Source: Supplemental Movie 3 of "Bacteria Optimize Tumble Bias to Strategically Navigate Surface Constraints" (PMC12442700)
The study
The authors hold single Escherichia coli cells in two optical traps to measure tumble bias (fraction of time spent tumbling), then release each near a coverslip and follow its swimming. Cells for this assay are HCB1736 (ΔcheY) carrying an arabinose-inducible, constitutively active CheY mutant; the strain and tumble bias of this cell are not stated.

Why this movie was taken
It illustrates how a 3D track is rebuilt from 2D bright-field images, with correction for xy shifts of the sample stage, which was moved by hand to keep the cell in view. No fluorescence. Height z is extracted from the width of the defocus halo; z = 0 is a cell lying against the surface. Left: background-subtracted field, red ellipse apparently marking the tracked cell. Top right: apparently its enlarged image, with frame number. Bottom right: reconstructed track, axes in µm. Red track is the surface residence period (between first and last crossings of z = 3 µm); blue is presumably the rest. Recording 25 fps; printed frames 2717 to 3100, about 15 s.

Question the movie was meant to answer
How does one cell's position, including its height above the surface, change over time?

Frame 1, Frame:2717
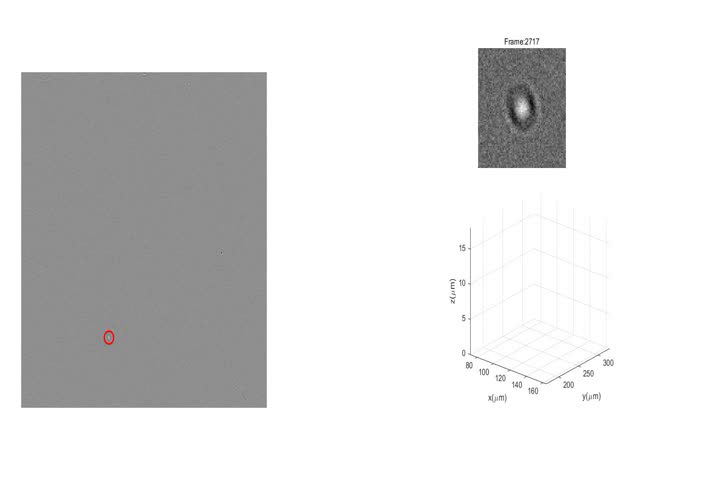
A single *Escherichia coli* cell, a rod about 1 µm wide and a few µm long, is free in liquid near a glass coverslip. Rotary motors in its envelope, driven by inward proton flow, turn several helical flagella. When the motors spin counterclockwise, the filaments bundle and push the cell in a run; when one or more switch to clockwise, the bundle loosens and the cell tumbles and reorients. Phosphorylated CheY normally promotes that switch. In the strain described for this assay, an always-active CheY mutant replaces it, so arabinose dose should set tumble bias without chemotactic signalling, though this cell's bias is not given. In other work, swimmers near glass are held there by hydrodynamic and steric interactions, and non-tumbling *E. coli* swim in clockwise circles beside a solid wall (PMC4438609); tumbles can help cells leave. The experiment asks how one cell's height and path change through such an encounter.

For now the cell's image is a bright core inside a dark ring, a defocused pattern that probably places the body well off the surface. The core is nearly round once the stretched display is allowed for, so it does not tell which way the body points. The track is still empty, so height, speed and run or tumble state cannot yet be read.

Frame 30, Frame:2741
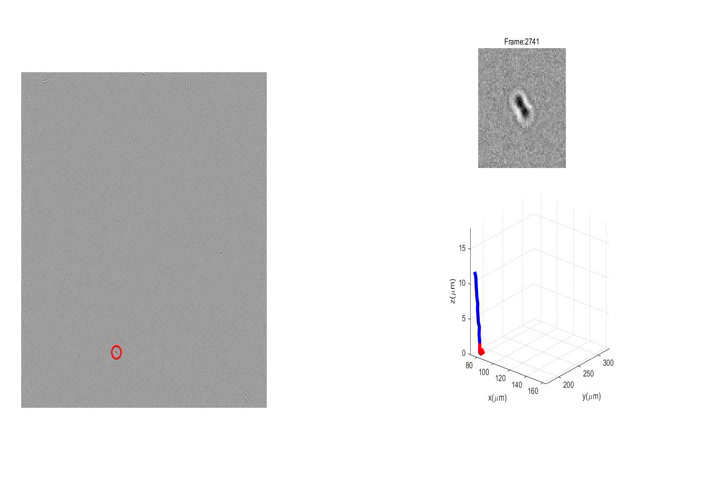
The cell swims steeply down to the glass and is then turned flat against it. It drops from about 11 to 12 µm to near z = 0 in roughly 0.65 s, a vertical speed near 17 µm/s, while moving sideways at about 10 to 12 µm/s. It therefore approaches at around 55° to the glass at about 20 µm/s. That is typical of a running *E. coli* and far too fast for sinking, so a counterclockwise-driven bundle was probably pushing it throughout. The descent shows no sharp turn, hence no clear tumble. Near the wall the image shrinks to a compact dark spot, so the body was pointing steeply at the glass.

Within about 0.2 s of arrival, the rod shows its full length and lies roughly parallel to the surface; its dark core reflects a change in focus. Probably the wall blocks the leading pole while the flagella keep pushing, and this contact torque, with hydrodynamic drag, rotates the body. The core has two dark lobes, but another cell filmed in this study shows the same pattern against the glass, so it is probably diffraction rather than a division septum. The surface track is still too short to show circling.

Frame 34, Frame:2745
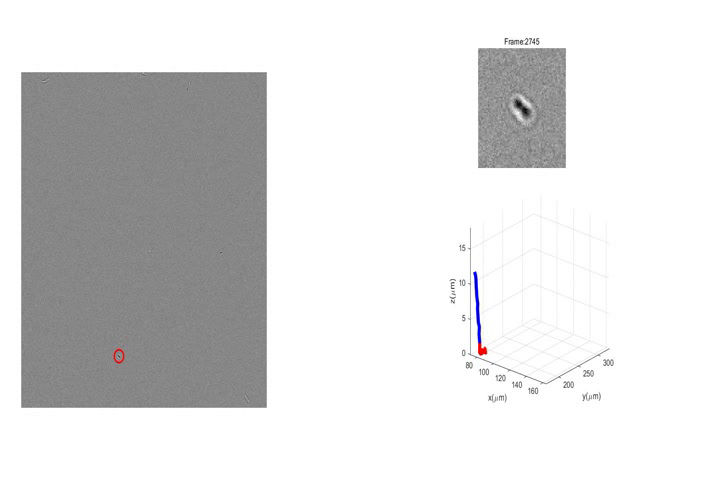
The cell has stopped descending and now swims along the glass, with its body wobbling as it goes. It advances about 3 µm in 0.16 s, near 20 µm/s, while z stays within about 1 µm of the surface, so contact has not cost it much speed. A speck elsewhere in the field stays put, so the stage is not carrying the cell.

The rod's long axis swings by 15 to 25° between neighbouring frames and back again, yet the cell keeps advancing roughly along its average axis. Its length stays the same through the swings once the stretched display is allowed for, so the wobble is seen mainly as rotation in the plane of the glass. That fits a body counter-rotating against a bundle that is not quite aligned with it, so the poles trace a cone, perhaps flattened by the wall. At 25 fps this rotation may be undersampled, so its rate cannot be read. A tumble is less likely, because the heading holds. The path is still too short to show curvature.

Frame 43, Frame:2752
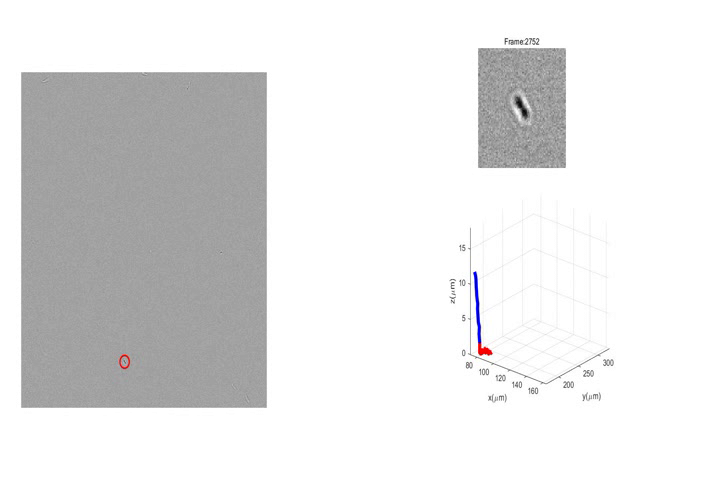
The cell keeps running along the glass, and nothing here looks like a tumble or attachment. Over 0.28 s it advances about 6 µm, more than two body lengths, mostly along its average axis, while the stationary speck shows the stage is not moving. That is roughly 20 µm/s, so the bundle is probably still intact and driven counterclockwise. Contact has evidently not stalled the motors.

The wobble recurs: the rod swings by around 20° within one 0.04 s frame, then swings back, without changing length. A repeated swing around a steady heading strengthens the case for body precession over tumbling, which should scatter the heading. The track stays within about 1 µm of z = 0, with small ripples. These could be real tilting of the body, but tilt also changes halo width, so they need not be true height changes. The path is still nearly straight and too short to judge circling.

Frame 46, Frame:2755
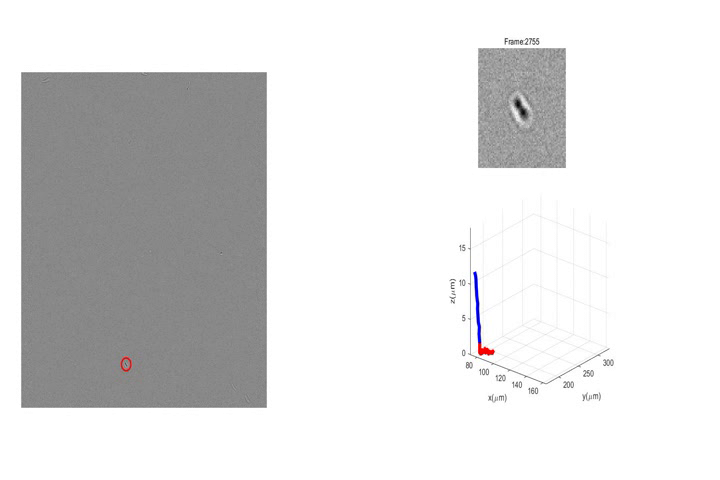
The cell keeps running along the glass at nearly the same pace and heading, so its bundle is probably still intact and turning counterclockwise. In 0.12 s the body advances roughly 2 µm, most of a body length, relative to the stationary speck, and z stays within about 1 µm of the surface.

The wobble comes round once more. The rod swings by roughly 25° for a single frame, then returns close to its original angle for the next two. Such brief excursions are what slow sampling of a fast precession could give. In other work the bodies of trapped, running *E. coli* rotate about 10 times a second (PMC3917375), so 25 fps would catch only two or three phases per turn. A brief tumble attempt could also swing the body, but it would be unlikely to restore the same heading each time. The path remains too short to judge circling.

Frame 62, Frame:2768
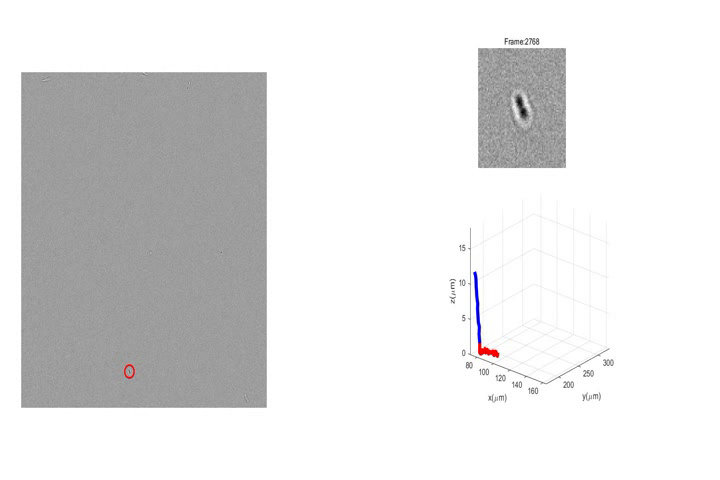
The cell slows to about half its earlier pace while staying on the glass, without stopping, attaching or escaping. Over 0.52 s it covers only about 5.5 to 6 µm against the stationary speck, near 11 µm/s, compared with about 20 µm/s just after landing. Thrust has probably dropped for a moment, perhaps because a filament strayed from the bundle, though closer contact and extra drag near the wall would do the same.

The body swings to both sides of its heading, spanning about 60°, and one swing covers nearly all of that within 0.04 s before most of it is undone in the next frame. The rod keeps the same length throughout. This two-sided swing fits precession of a counter-rotating body better than brief one-sided excursions; its width, together with the slowing, also allows some loosening of the bundle. The cell stays within about 1 µm of the surface, and circling is not yet evident.

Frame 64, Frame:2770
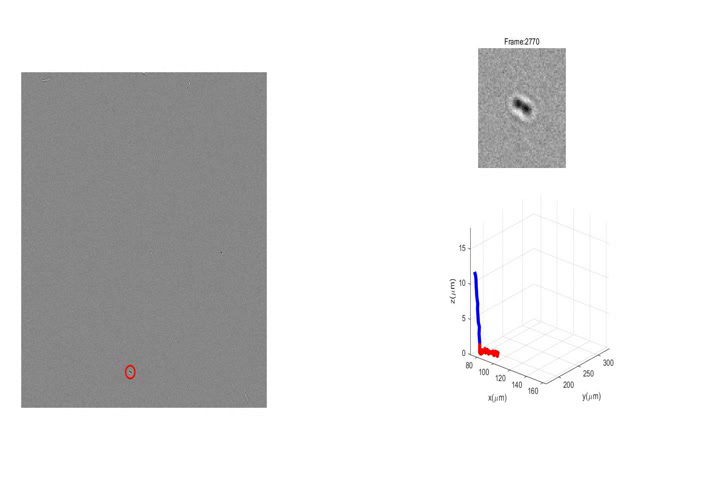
The cell is still gliding along the glass, and its body goes through one more swing of the wobble. The long axis holds nearly steady for 0.04 s, then turns by about 30° in the next 0.04 s. The rod keeps its length, so there is no sign that a pole has tipped away from the glass; the swing lies mainly in the plane of the surface.

The cell advances by only about a micrometre or less, too little to measure speed or heading, and its height stays near zero. A counter-rotating body on a mostly intact bundle therefore remains the likeliest explanation. A tumble just starting could look the same in a single frame, since *E. coli* tumbles typically last 0.1 to 0.2 s. A return of the axis with the heading unchanged would favour precession, whereas a lasting turn would favour a tumble.

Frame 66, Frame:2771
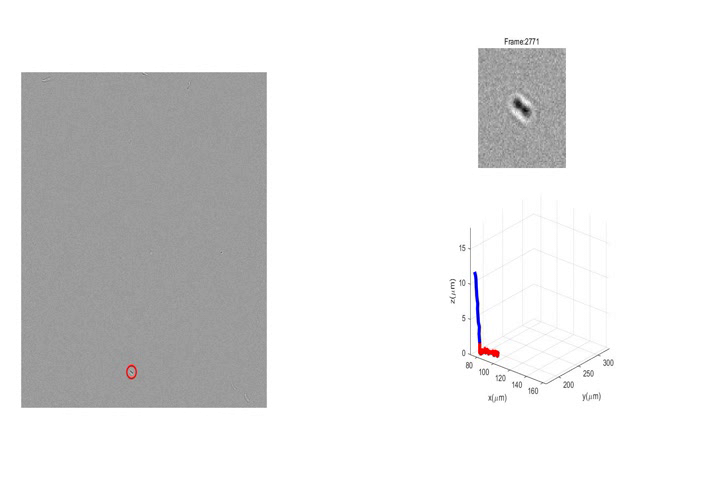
The cell is still riding along the glass, and its body has hardly moved since the last swing. In 0.04 s the long axis turns back by less than 10°, with the rod's length unchanged, so it is still well short of its earlier angle. This neither confirms nor excludes the precession I proposed, a body counter-rotating on a bundle that is slightly out of line with it, because a single frame may catch a slow part of the cycle.

The cell moves forward by about a micrometre relative to the stationary speck, and its height stays near zero, so it shows neither escape nor a stall. The swing alone gives no reason to infer clockwise switching, but one frame cannot settle whether the heading is unchanged. A tumble lasting a few frames therefore remains possible.

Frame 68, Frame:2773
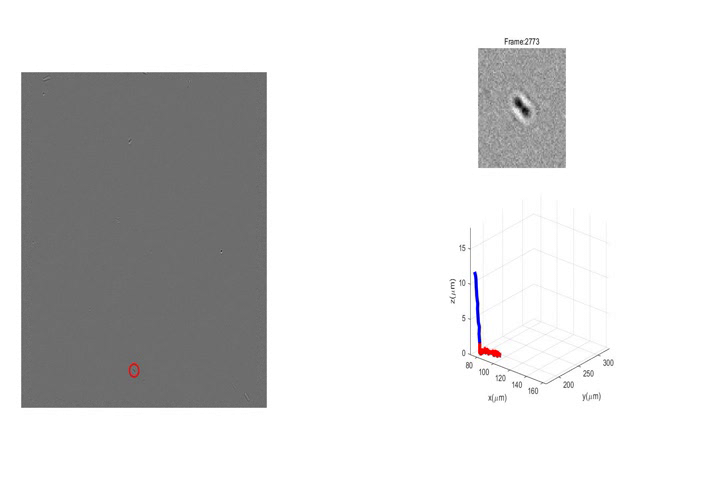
The cell is still running along the glass, and its body makes another wide wobble. In 0.04 s the long axis swings by about 45 to 50° to the other side of the direction of travel, and by the next frame it is back within about 10° of where it started, with no change in the rod's length. Meanwhile the cell keeps advancing, roughly 1.5 µm in 0.08 s relative to the speck, which itself begins to shift as the stage starts to move. Its height stays near zero.

This quick return favours precession and makes a full tumble unlikely. The heading has not been wholly steady, however: over the past 0.2 s the path has run some 40 to 50° off the line followed before, and the speed has recovered to nearly 20 µm/s. A brief, partial loosening of the bundle could explain the preceding slow stretch and this bend, with the bundle now pushing again, probably with its motors turning counterclockwise. One out-and-back swing in two frames suits a wobble near 12 per second, but faster rotation could look the same at this frame rate.

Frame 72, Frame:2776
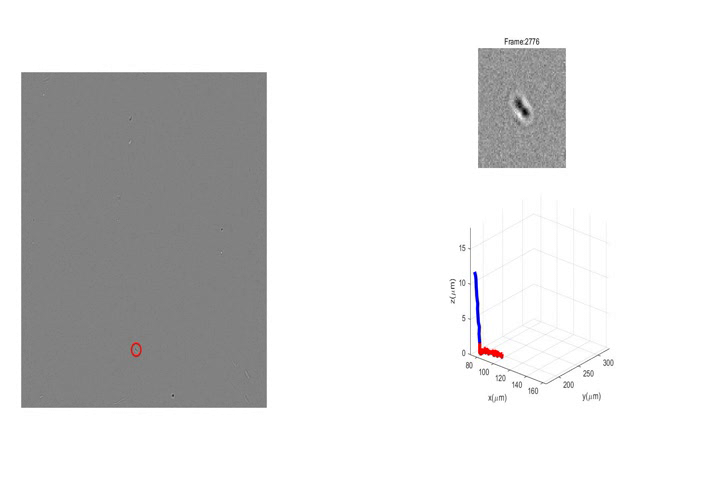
The cell keeps running along the glass, but most of its large jump across the field comes from the moved stage. Scattered specks shift the same way by nearly the same distance, so the sample itself moved. Uncorrected, this would imply about 100 µm/s, several times *E. coli*'s usual swimming speed. Relative to the specks, the cell gains only about 1 to 2 µm in 0.12 s, and the track lengthens smoothly with z near zero. That fits a bundle still pushing, probably counterclockwise.

The body again swings by about 45° for one frame, comes back by about 35°, then turns on by another 15°, so it ends close to where it began. This repetition around a maintained advance supports precession over a tumble. The frame-to-frame alternation then lapses, so a steady 12 per second wobble no longer fits well; a somewhat different or irregular rate, sampled too slowly, is likelier. Circling is still not evident.

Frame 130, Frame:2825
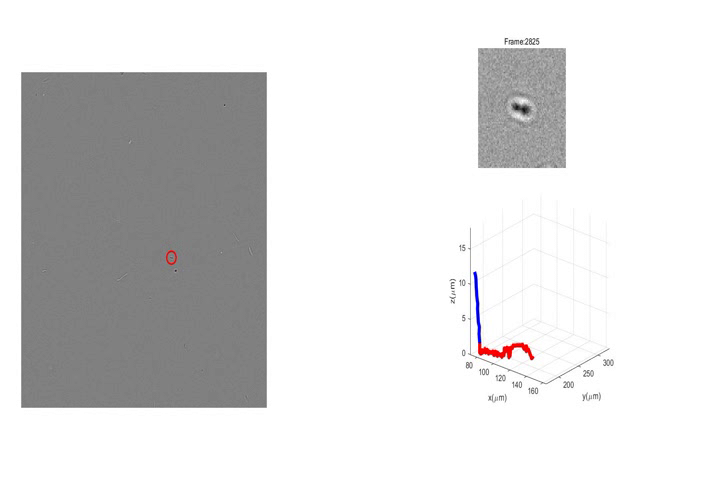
The cell keeps swimming along the glass for about 2 s, but partway through it lifts off slightly, tips one pole, and settles again without escaping. Relative to the stuck specks it covers about 35 µm, near 18 µm/s, so near-wall drag has not slowed it much and its bundle is probably still driven counterclockwise.

The arch in the track is not yet circling. Much of it exceeds the sideways travel, giving a rise of roughly 1 to 1.5 µm that lasts about 1 s, inside the 3 µm limit. The image supports a real lift: the dark core thins, the rod almost disappears as it nears focus, and at moments only one pole stays dark, so the poles sit at different heights. The body probably pitched up, then was pressed or drawn back by its own flow beside the wall before its flagella could carry it away.

The core has widened again by the end, while the path bends by about 40 to 45° and the body swings about the new heading. This could be the start of wall-induced curving or a brief tumble; a smooth, same-sided continuation would favour curving.

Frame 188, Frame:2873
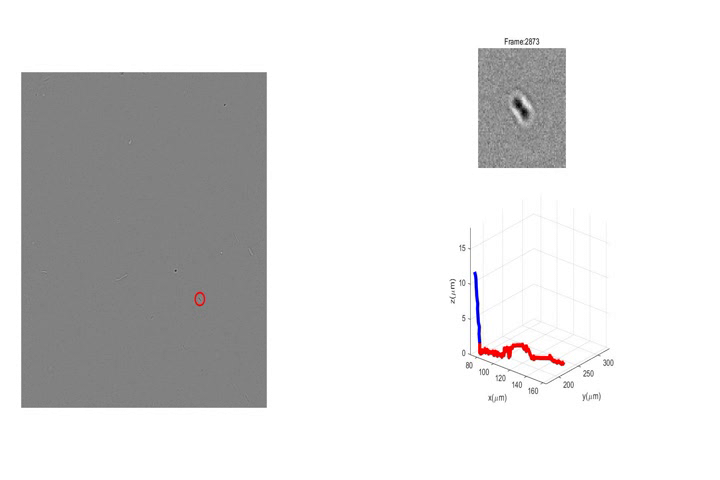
The cell slows and turns, then settles into a new, nearly straight run along the glass. Relative to the stuck speck it moves only about 3 to 4 µm in the first 0.3 s, roughly 12 µm/s, while its body swings erratically, by up to about 85° between frames. It then holds about 20 µm/s for 1.6 s.

The heading swings back by about 40°, opposite to the preceding bend, so this is not a smooth, same-sided curve. A brief drop in speed with erratic body swings, followed by a straight path, now favours a weak tumble over wall-induced curving. Perhaps one or a few motors switched clockwise and partly opened the bundle. In other work, still fluid beside a wall suppresses tumbles and limits how far they reorient the cell (PMC5082759), which would fit a small turn without escape. Flow around the speck, which the cell passes at roughly a body length without sticking, could also have deflected it.

The body then stays within about 20° of its travel direction. This narrower wobble would fit a re-formed, better aligned bundle. The track stays close to z = 0 with small ripples, so the possible tumble did not free the cell from the surface.

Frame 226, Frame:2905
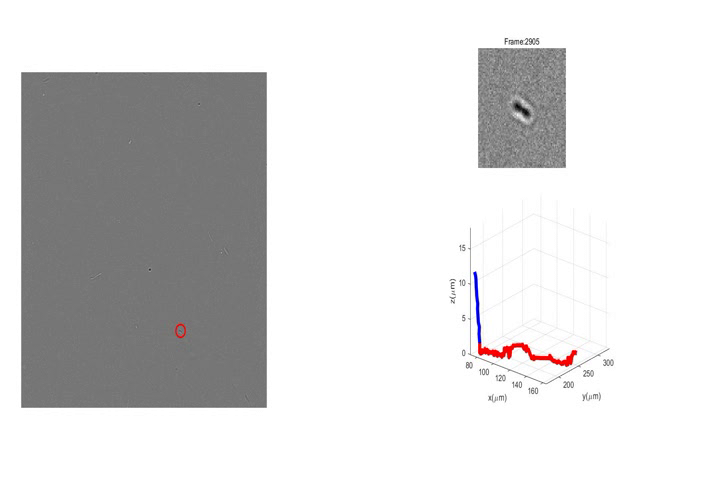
The cell swerves to one side and back, slowing as it does so, then runs straight along the glass. Over about 0.8 s its path bends by some 40 to 50° one way, its speed sags from about 18 to 12 to 14 µm/s, and within about 0.2 s the heading returns close to the original. It then speeds up to about 22 µm/s. Across the 1.3 s it covers roughly 22 µm relative to the stuck speck. Wall-induced torque should keep bending the path the same way, so the reversal and the slowing favour a passing disturbance of the bundle, perhaps a brief clockwise switch of one motor, over steady curving or a full tumble. Sustained circling is not shown.

The wobble widens as the swerve begins: the body tilts to either side of its heading, with steps of 50 to 70° between frames, while the cell keeps advancing. The close alignment of the preceding straight run has therefore been lost for now, which also suits a disturbed bundle. At the end the track rises by about 1 µm and the dark core thins, so the cell probably lifts slightly, but it has not escaped.

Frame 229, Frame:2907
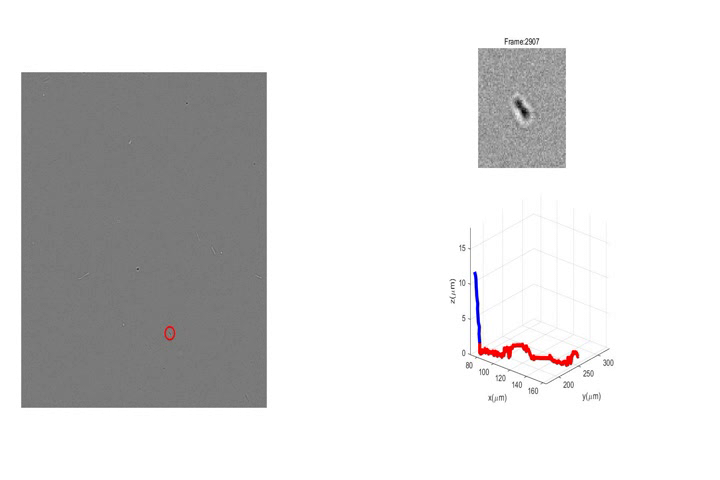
The cell keeps running along the glass as its body precesses to the other side of the heading, and nothing suggests attachment or escape. The stuck specks all slide together while the cell moves with them, so most of its displacement is stage motion. Relative to them it gains only about 2 µm in 0.08 s, consistent with the brisk pace just before and a bundle still pushing, probably counterclockwise.

The rod swings by roughly 45° in 0.04 s, then comes about 25° back to lie near its travel direction. This out-and-partway-back swing around a maintained advance fits a counter-rotating body better than a tumble, though two frames cannot exclude a brief filament disturbance.

The slight rise I suspected is already reversing, with the track's tip hooking down by half a micrometre or more. The dark core widens again at the same time, so the cell is probably settling back toward the glass, although body tilt during the swing could alter the halo too.

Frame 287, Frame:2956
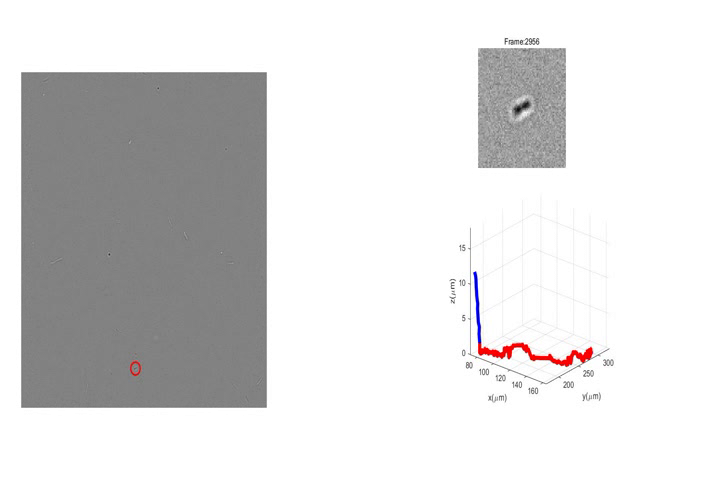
The cell keeps swimming along the glass but turns twice to the same side. Relative to the stuck speck it covers about 36 µm in 2 s, near 19 µm/s, with no clear pause. A still-pushing, probably counterclockwise-driven bundle is therefore likely. Two further stage shifts add nothing to this distance.

The path bends by about 30 to 40° early, with a short dip to around 14 µm/s, then runs nearly straight for about a second. Over the last 0.6 s it bends by another 60° or so, and the body comes round to lie close to the new heading. Same-sided turns without a stop could reflect torque from the body and bundle counter-rotating beside the wall. The straight stretch between them and the brief slowing leave room for clockwise switching. A faint object passes close to the leading pole as the last turn sharpens and could also have deflected the cell.

The rod keeps its length and its height stays near zero. Neither escape nor a full circle is shown.

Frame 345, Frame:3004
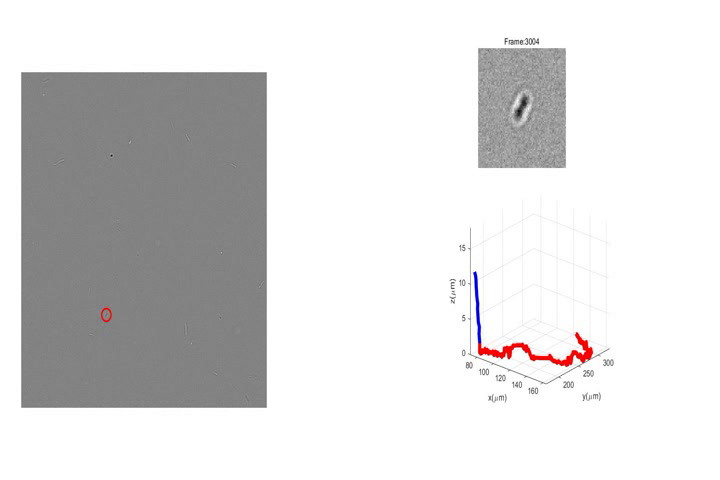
The cell leaves its turn and settles into a steady, almost straight run along the glass. Relative to the stuck speck it covers roughly 40 µm in 1.9 s, near 20 µm/s with no pause, so the bundle is probably still intact and turning counterclockwise. The track now appears to climb, but this sideways travel accounts for nearly all of it in the oblique plot. Escape is therefore not indicated.

The heading shifts by perhaps 10 to 15°, then holds. A steady wall torque should keep bending the path, so wall torque as the cause of the last turns now looks weaker. Intermittent disturbances, such as a filament straying after a brief clockwise switch, become more plausible, although a changing gap from the glass could also vary the torque.

The body wobbles by only about 10 to 15° to either side of its heading, the narrowest sustained wobble so far. Steady speed, a straight path and a small wobble together suggest a well-aligned bundle.

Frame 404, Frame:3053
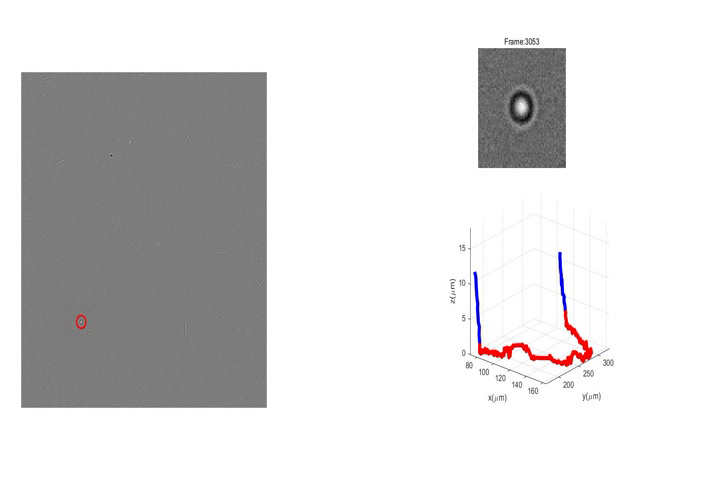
The cell escapes the glass: its body tips out of the surface plane and the flagella then drive it back into the liquid. Escape follows a less steady second on the wall. The cell slows to about 12 µm/s, its path bends by some 40°, and it resumes at about 17 µm/s with wider body swings. The rod then swings by about 65° within a frame and shortens sharply, and one pole turns bright while the other stays dark, so the poles sit at different heights. The image nearly vanishes as the body crosses focus, then reappears as a bright core inside a widening ring.

The sideways speed drops to about 9 µm/s while the climb builds from about 8 to 13 µm/s, passing 3 µm about 12 s after arrival and reaching z near 10 to 11 µm. This is active swimming, so the bundle is probably turning counterclockwise again or still. The real climb is oblique, around 40° steepening toward 55°.

The sharp body swing and the loss of forward speed favour a tumble that freed the cell. However, precession pitching a pole outward, or deflection by a nearby object, remains possible; filaments are unseen.

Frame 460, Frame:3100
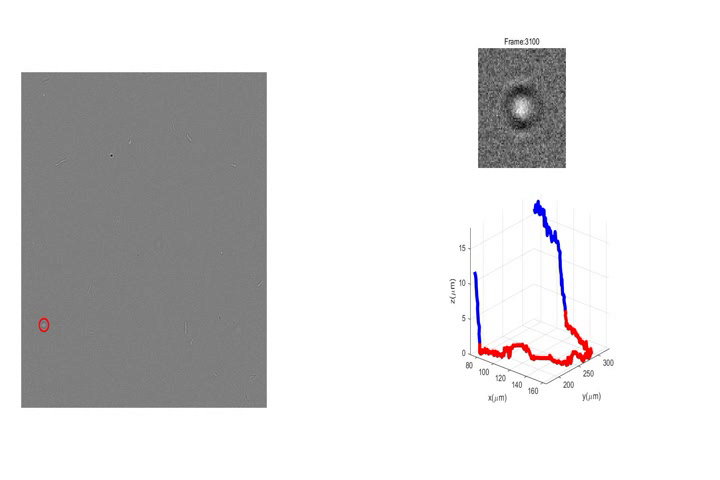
The freed cell keeps swimming through open liquid but abandons its steep climb, perhaps because it tumbled briefly soon after leaving the wall. Relative to the stuck specks it speeds up sideways from about 9 to nearly 20 µm/s, then holds about 17 µm/s, while its climb falls from about 13 to some 2 to 3 µm/s. Its total speed therefore changes little; mainly its direction has levelled. Allowing for sideways travel in the oblique plot, the cell ends near z = 15 to 16 µm. Most of the levelling comes within the first 0.3 s, together with a sideways turn of some 40°, and a further turn of about 20° follows half a second later.

Rotational diffusion is usually too slow for such a turn, and wall forces should be weak this far out, so a brief clockwise switch is likeliest, although no pause is seen. The later steady advance fits a counterclockwise-driven bundle. The ragged 1 µm steps in height match a fainter, noisier halo rather than real hops, and height may be less reliable here. A second tumble in the bulk would modestly support a tumble as the cause of escape, but the flagella remain unseen.

